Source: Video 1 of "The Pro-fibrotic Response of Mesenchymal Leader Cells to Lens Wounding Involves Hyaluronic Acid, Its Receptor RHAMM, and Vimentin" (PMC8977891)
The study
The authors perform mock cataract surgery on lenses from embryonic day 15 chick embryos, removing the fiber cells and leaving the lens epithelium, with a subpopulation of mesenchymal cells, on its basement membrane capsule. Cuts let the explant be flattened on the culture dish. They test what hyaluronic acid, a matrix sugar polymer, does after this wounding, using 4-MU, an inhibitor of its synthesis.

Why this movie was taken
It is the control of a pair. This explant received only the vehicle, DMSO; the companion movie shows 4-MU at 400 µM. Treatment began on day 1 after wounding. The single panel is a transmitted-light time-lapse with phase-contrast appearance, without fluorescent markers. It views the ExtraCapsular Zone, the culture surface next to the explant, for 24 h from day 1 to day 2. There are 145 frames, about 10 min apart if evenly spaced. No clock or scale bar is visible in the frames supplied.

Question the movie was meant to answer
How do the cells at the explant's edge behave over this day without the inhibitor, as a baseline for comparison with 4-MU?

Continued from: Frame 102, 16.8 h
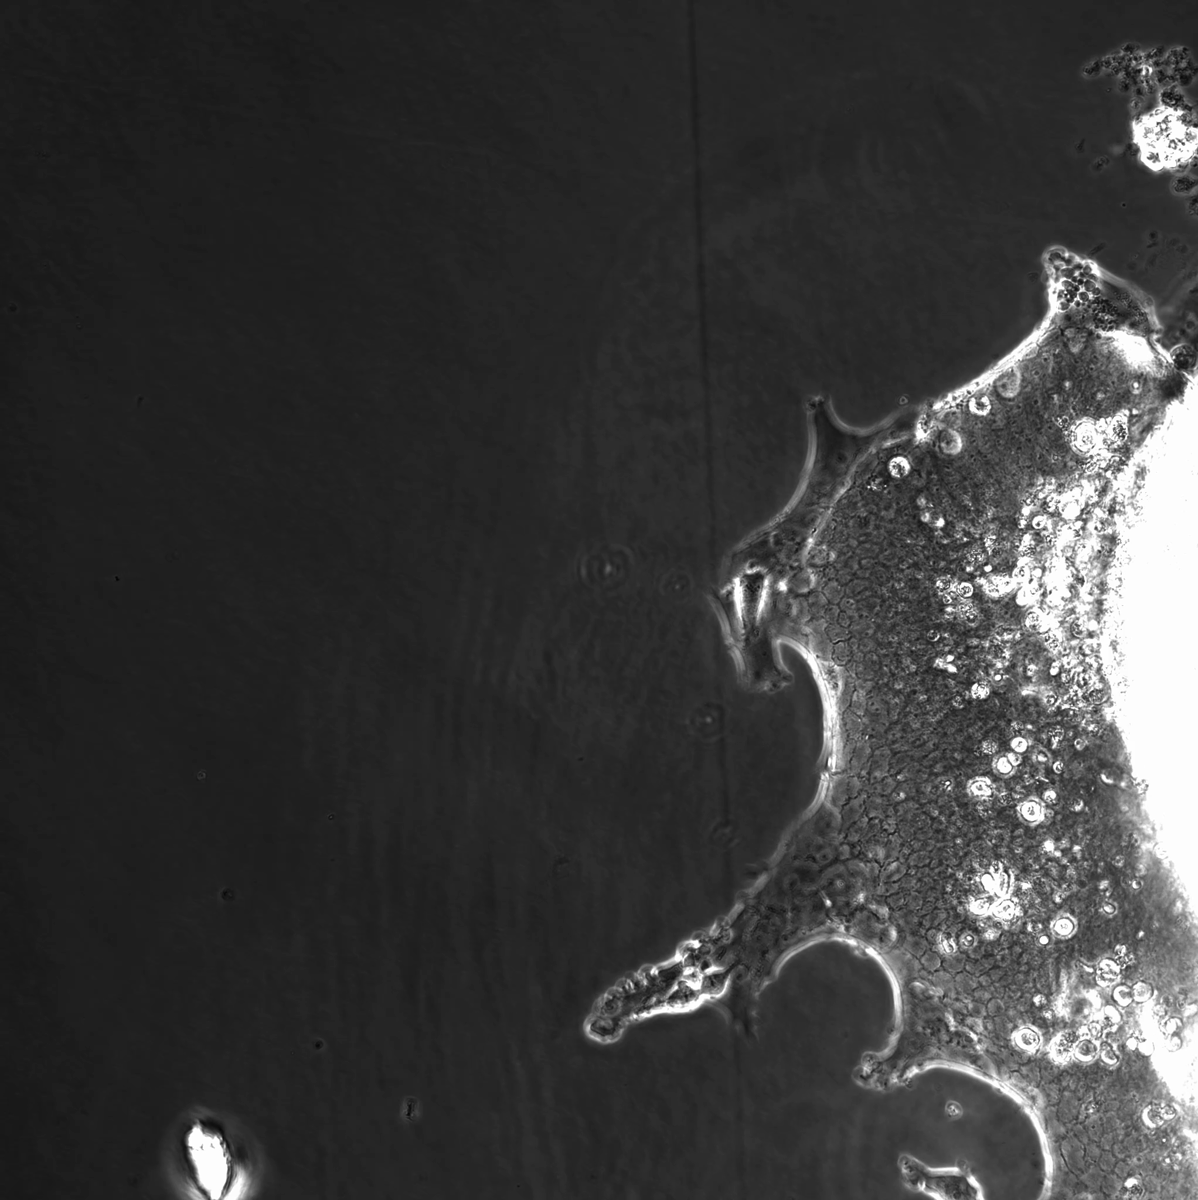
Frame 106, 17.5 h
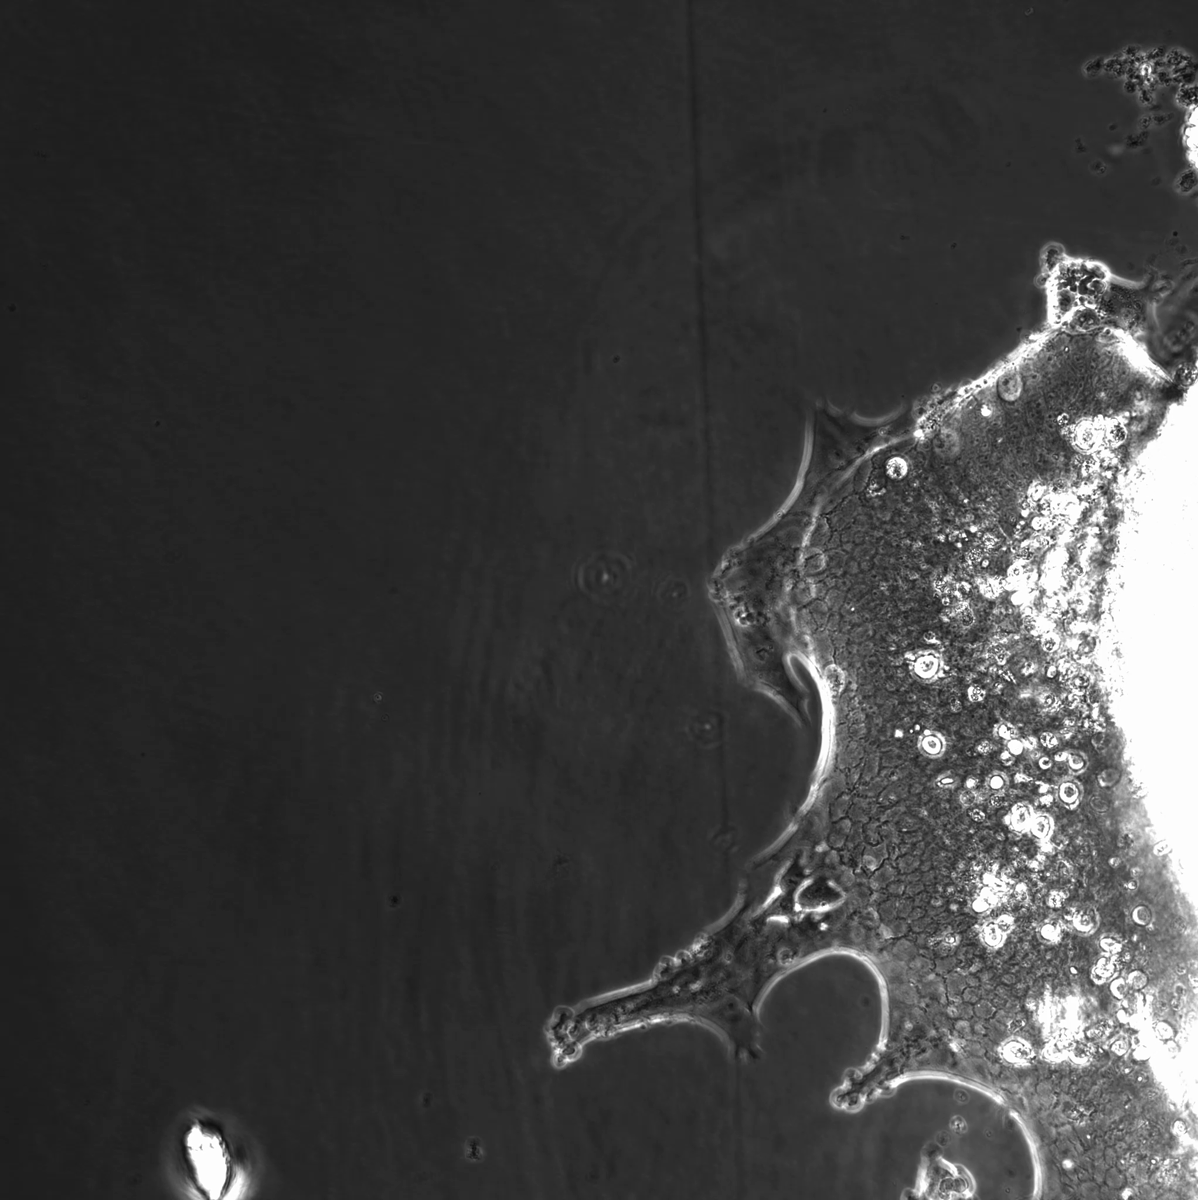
The long strand is pulling outward again, and the sheet behind it is probably being strained. Its blunt tip regains a splayed end by 17.2 h and by 17.5 h has recovered a little over half of the reach it lost since 14 h, while the rounded cells along the strand flatten. This fits renewed adhesion after division, so the loss of grip I described is at least partly reversed. At the base, short bright-edged clefts appear by 17.2 h and lengthen; by 17.5 h one outlines a small dark area among the cells. Junctions are probably parting under the load, although cells rounding or contracting there could look similar.

On the outer bulge, the bright streaks break up and fade by 17.3 h, favouring transient gaps that resealed or taut cells that relaxed. The bulge's lower corner narrows and folds toward the bay's rim, leaving a slit; whether the two adhere is unclear.

The lower anchor creeps outward with followers behind it. The isolated cell or cluster in the lower bay elongates by 17.0 h, then contracts into a lobed form, so its hold remains unstable.

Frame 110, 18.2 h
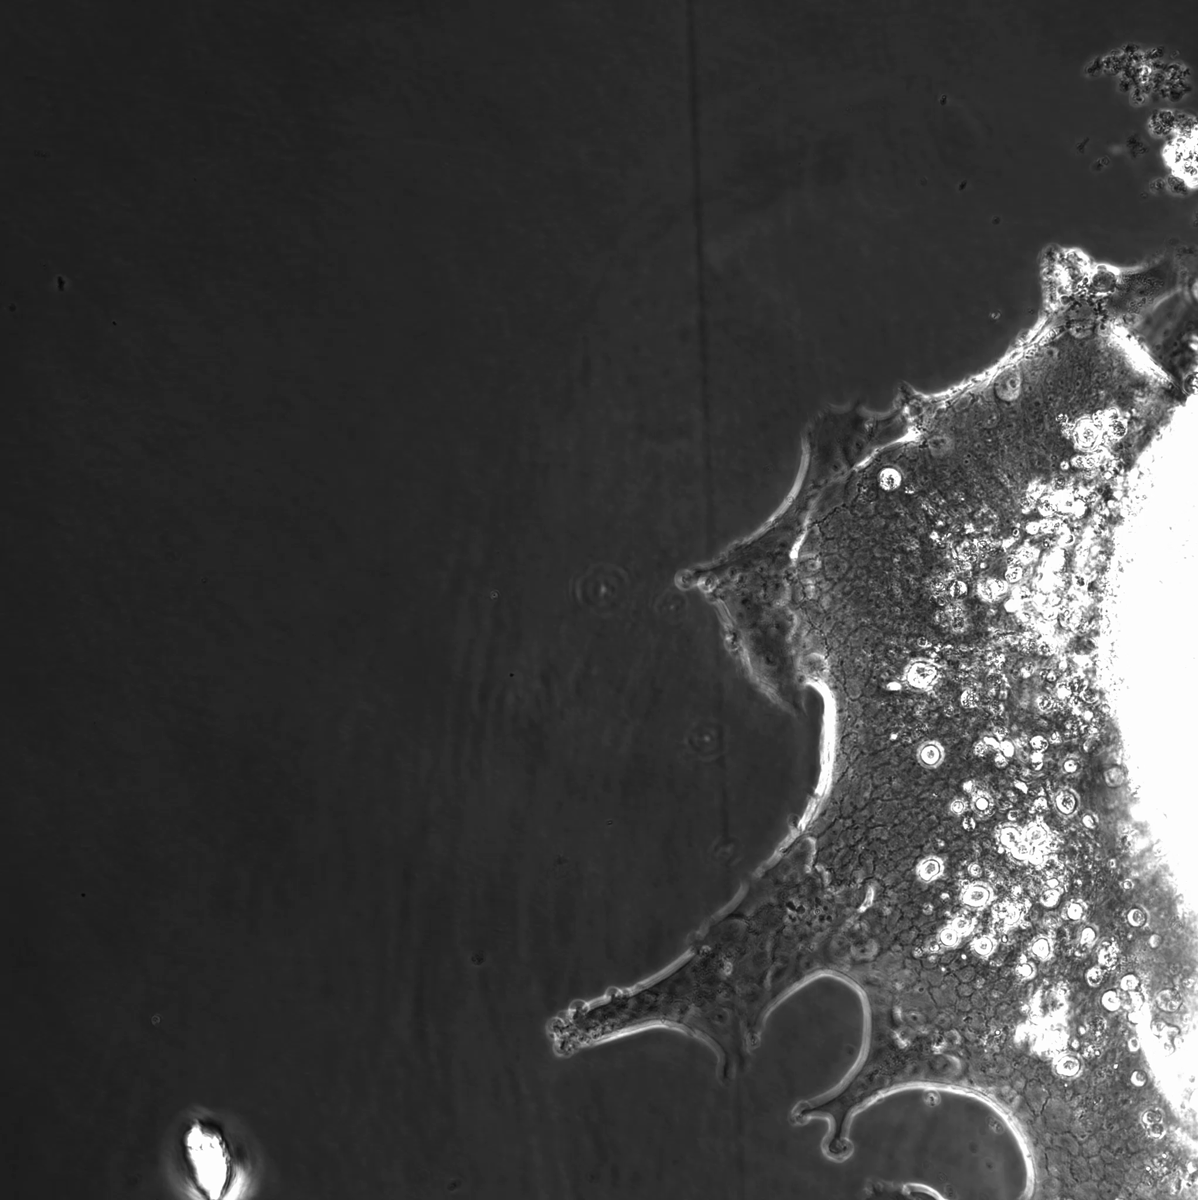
The sheet is repairing or relaxing the disturbance at the base of the long strand while its edge cells change anchors. The bright-edged area there contracts from a slit to a near-circle by 17.8 h, becomes lobed and granular at 18.0 h, and leaves only scattered granules among flat cells by 18.2 h. A small opening pulled shut by its rim and filled by protruding neighbours would explain this, as would a contracted, blebbing cell flattening again. Either way, the junction failure I inferred was at most brief. The strand's base becomes smoother and broader, while its tip holds position.

The outer bulge sharpens into a point that advances mainly after 17.8 h, suggesting fresh adhesion and traction. The slit beside its lower corner closes by 18.0 h, so the two edges have probably adhered, though overlap remains possible. The lower anchor splits into two knobbed tips by 18.2 h, dividing its hold between two sites. The cobblestone followers stay cohesive, and the isolated cell or cluster has mostly left the view.

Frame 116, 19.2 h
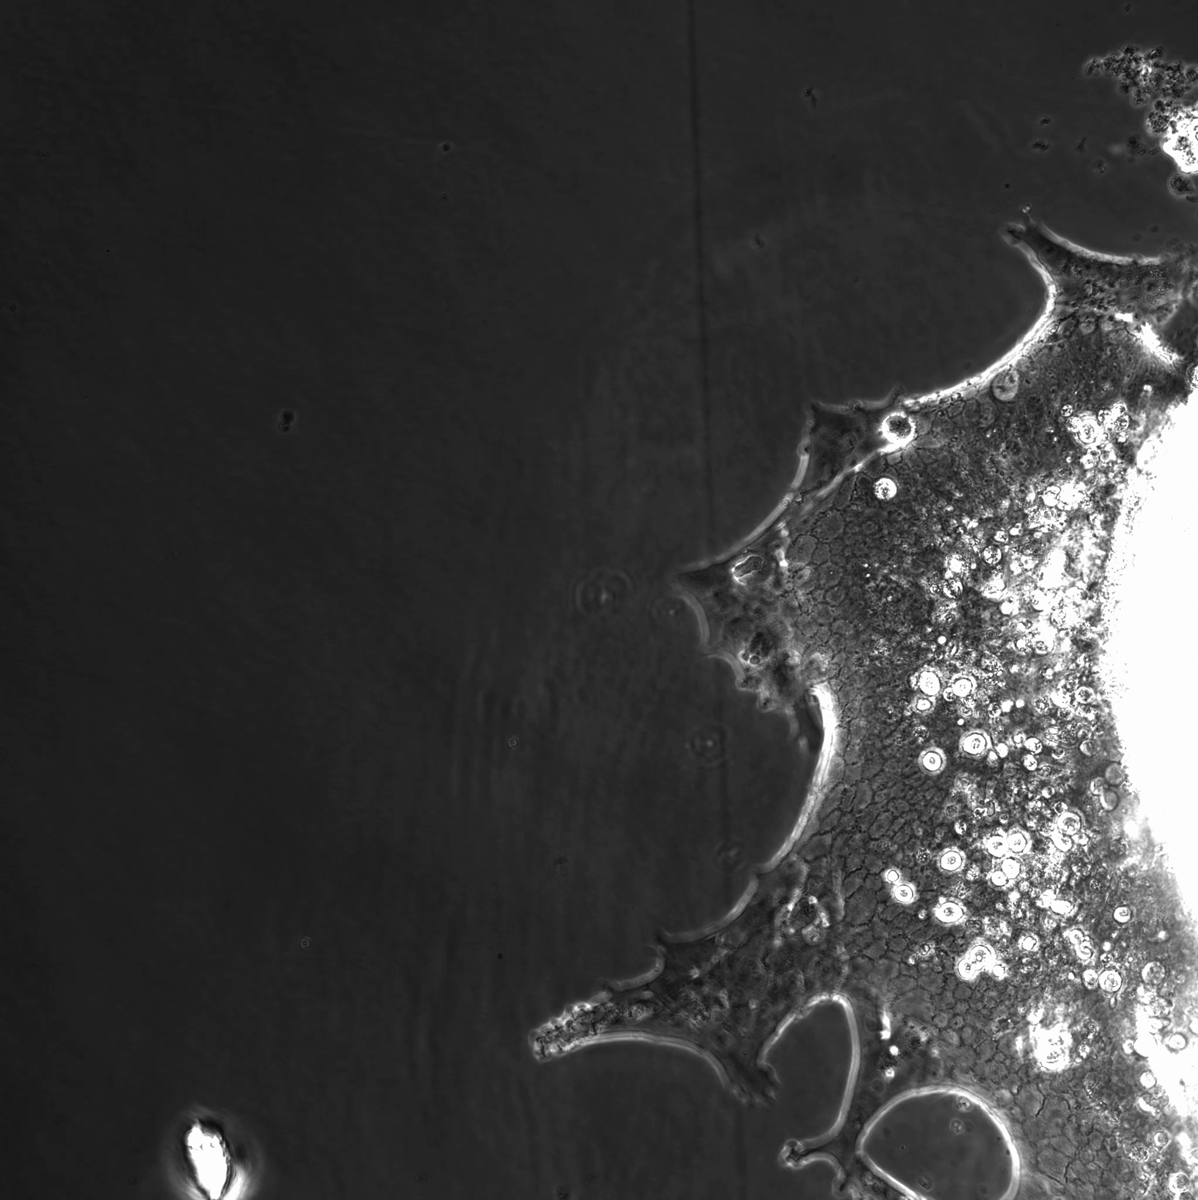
A cell at the leading edge probably divides without breaking the sheet's margin. On the outer bulge, the flap at the lower corner shortens by 18.3 h and rounds into a refractile body at 18.5-18.7 h. Two adjoining bodies replace it at 18.8 h, and they flatten into a lobed, granular patch by 19.2 h. This favours mitosis, although chromosomes are not resolved, and it undoes the seal I inferred between this flap and the bay's rim. Another edge cell rounds near the upper corner by 19.0 h, with its outcome still open.

Anchors also renew: the uppermost stub spreads from 18.7 h into a forked point between taut arcs, and the long strand creeps outward while a new point forms on its flank. The lower anchor's knobs rejoin by 18.3 h, and its tip meets a cell process reaching up from outside the view at 18.8 h; by 19.0-19.2 h the two form one branched strand that almost encloses the visible lower bay. That process may belong to the isolated cell or cluster that left there, so a separated cell could have been recaptured, although continuity outside the view is unseen.

The strand's base is not settled as I suggested, because a bright-edged, lobed outline reappears there by 18.7 h. Nearby, a granular rounded body gives way to bright granules by 19.2 h, possibly a dying cell.

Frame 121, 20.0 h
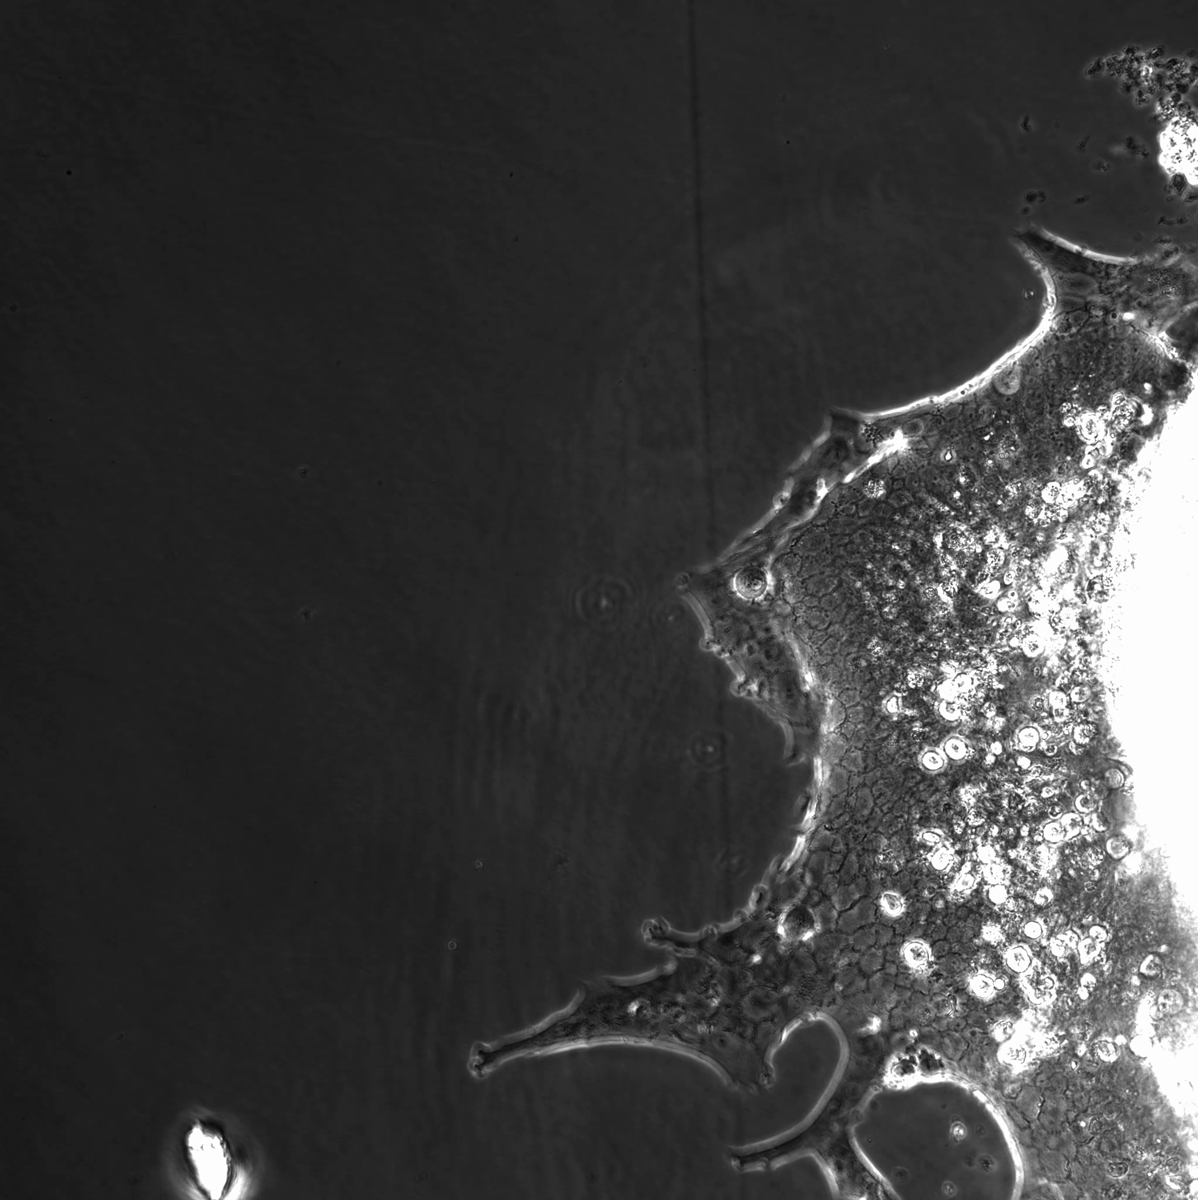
The long strand is advancing again and carrying its load further out: its tip holds position until about 19.5 h, then moves quickly away from the explant, passing its 14 h reach, and tapers to a small fork, while the rounded bodies along it flatten, so traction is probably renewed. A knobbed finger emerges above its base by 19.8-20.0 h, and the lower anchor also extends.

The upper-corner cell I left open is replaced by two adjoining bodies at 19.7 h, which become granular and flatten by 20.0 h, so it probably divided. The corner then retracts slightly, and slits or taut cells reappear behind the bulge's edge. Other cells round at the bulge's tip and the strand's base, while one on the lower bay's rim becomes lobed and granular, so division or blebbing death remains possible.

The flap from the earlier probable division spreads along the large bay's rim, restoring apparent contact. That rim changes from a thick continuous band to broken segments, perhaps as its contractile cells flatten or lose tension. The cobblestone sheet behind stays intact.

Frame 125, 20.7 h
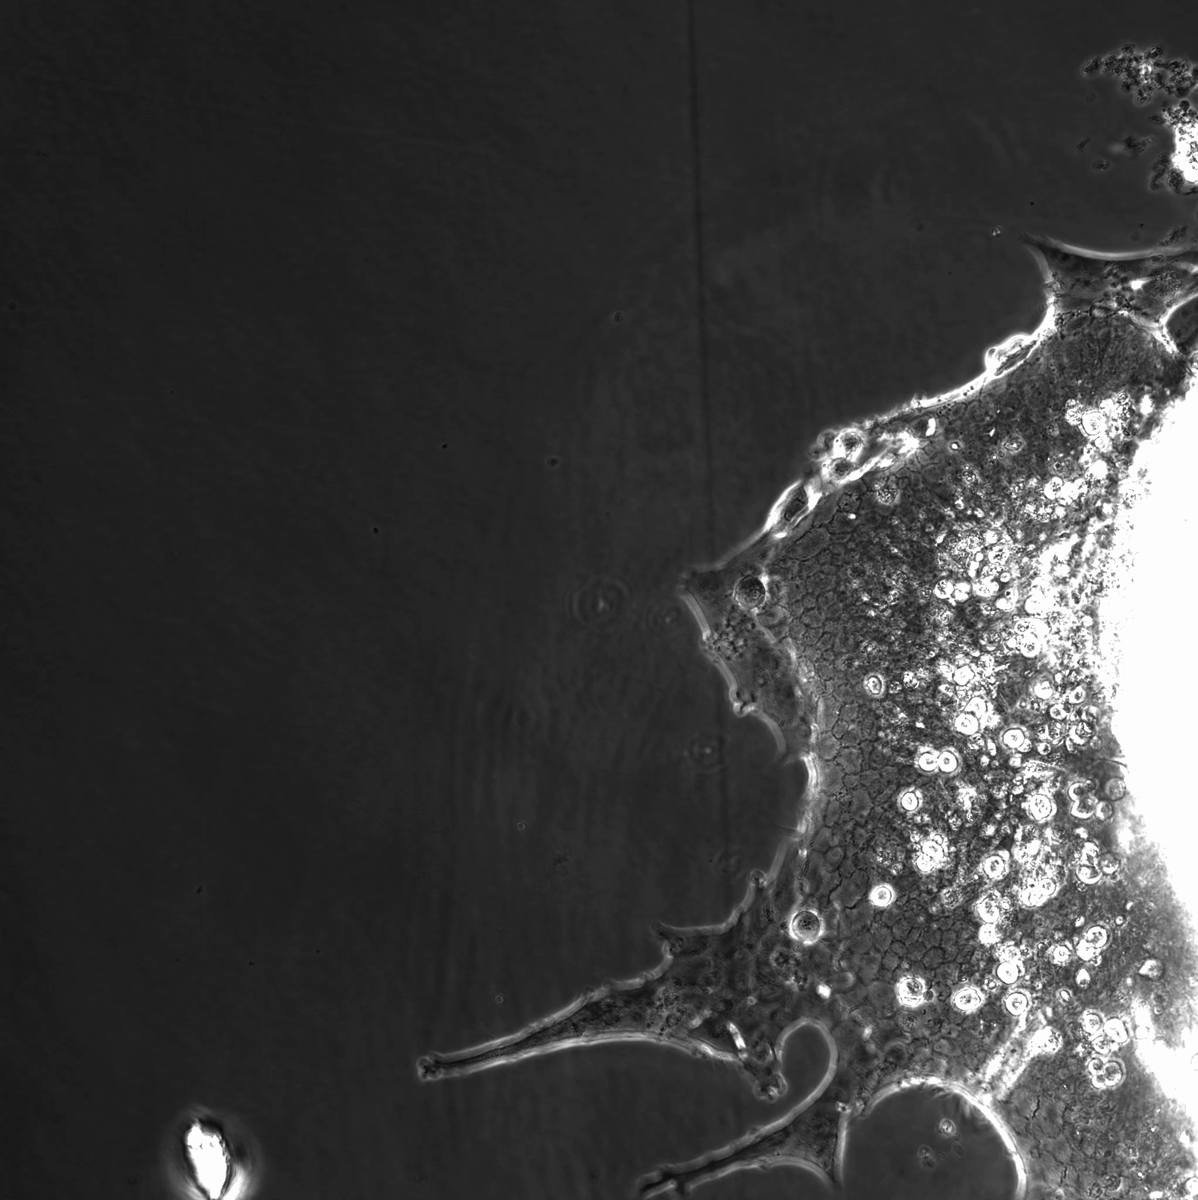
The edge cells are shifting their pull toward the two lower projections as the bulge's upper corner gives way. The long strand keeps advancing, more slowly after 20.3 h, and the lower anchor lengthens with followers broadening its base. The knobbed finger above the strand's base has become a blunt corner as cells fill in beside it. On the outer bulge, cells at the upper corner round by 20.3 h; by 20.7 h one is replaced by two adjoining bodies, which favours division, and the corner has collapsed into lobed, refractile cells with bright-rimmed openings behind it. Rounding for division could have loosened its adhesions, but contraction after detachment is also possible.

The lobed cell on the lower bay's rim flattens to leave a smooth margin by 20.3 h. A cell at the strand's base rounds at 20.3 h, becomes a lobed, granular patch at 20.5 h and is largely flat by 20.8 h. Both make the blebbing death I left open less likely, though daughters are not clearly resolved in either. Two other rounded cells persist. A bright streak running inward from the lower bay's rim from 20.5 h may mark strained junctions or taut cells.

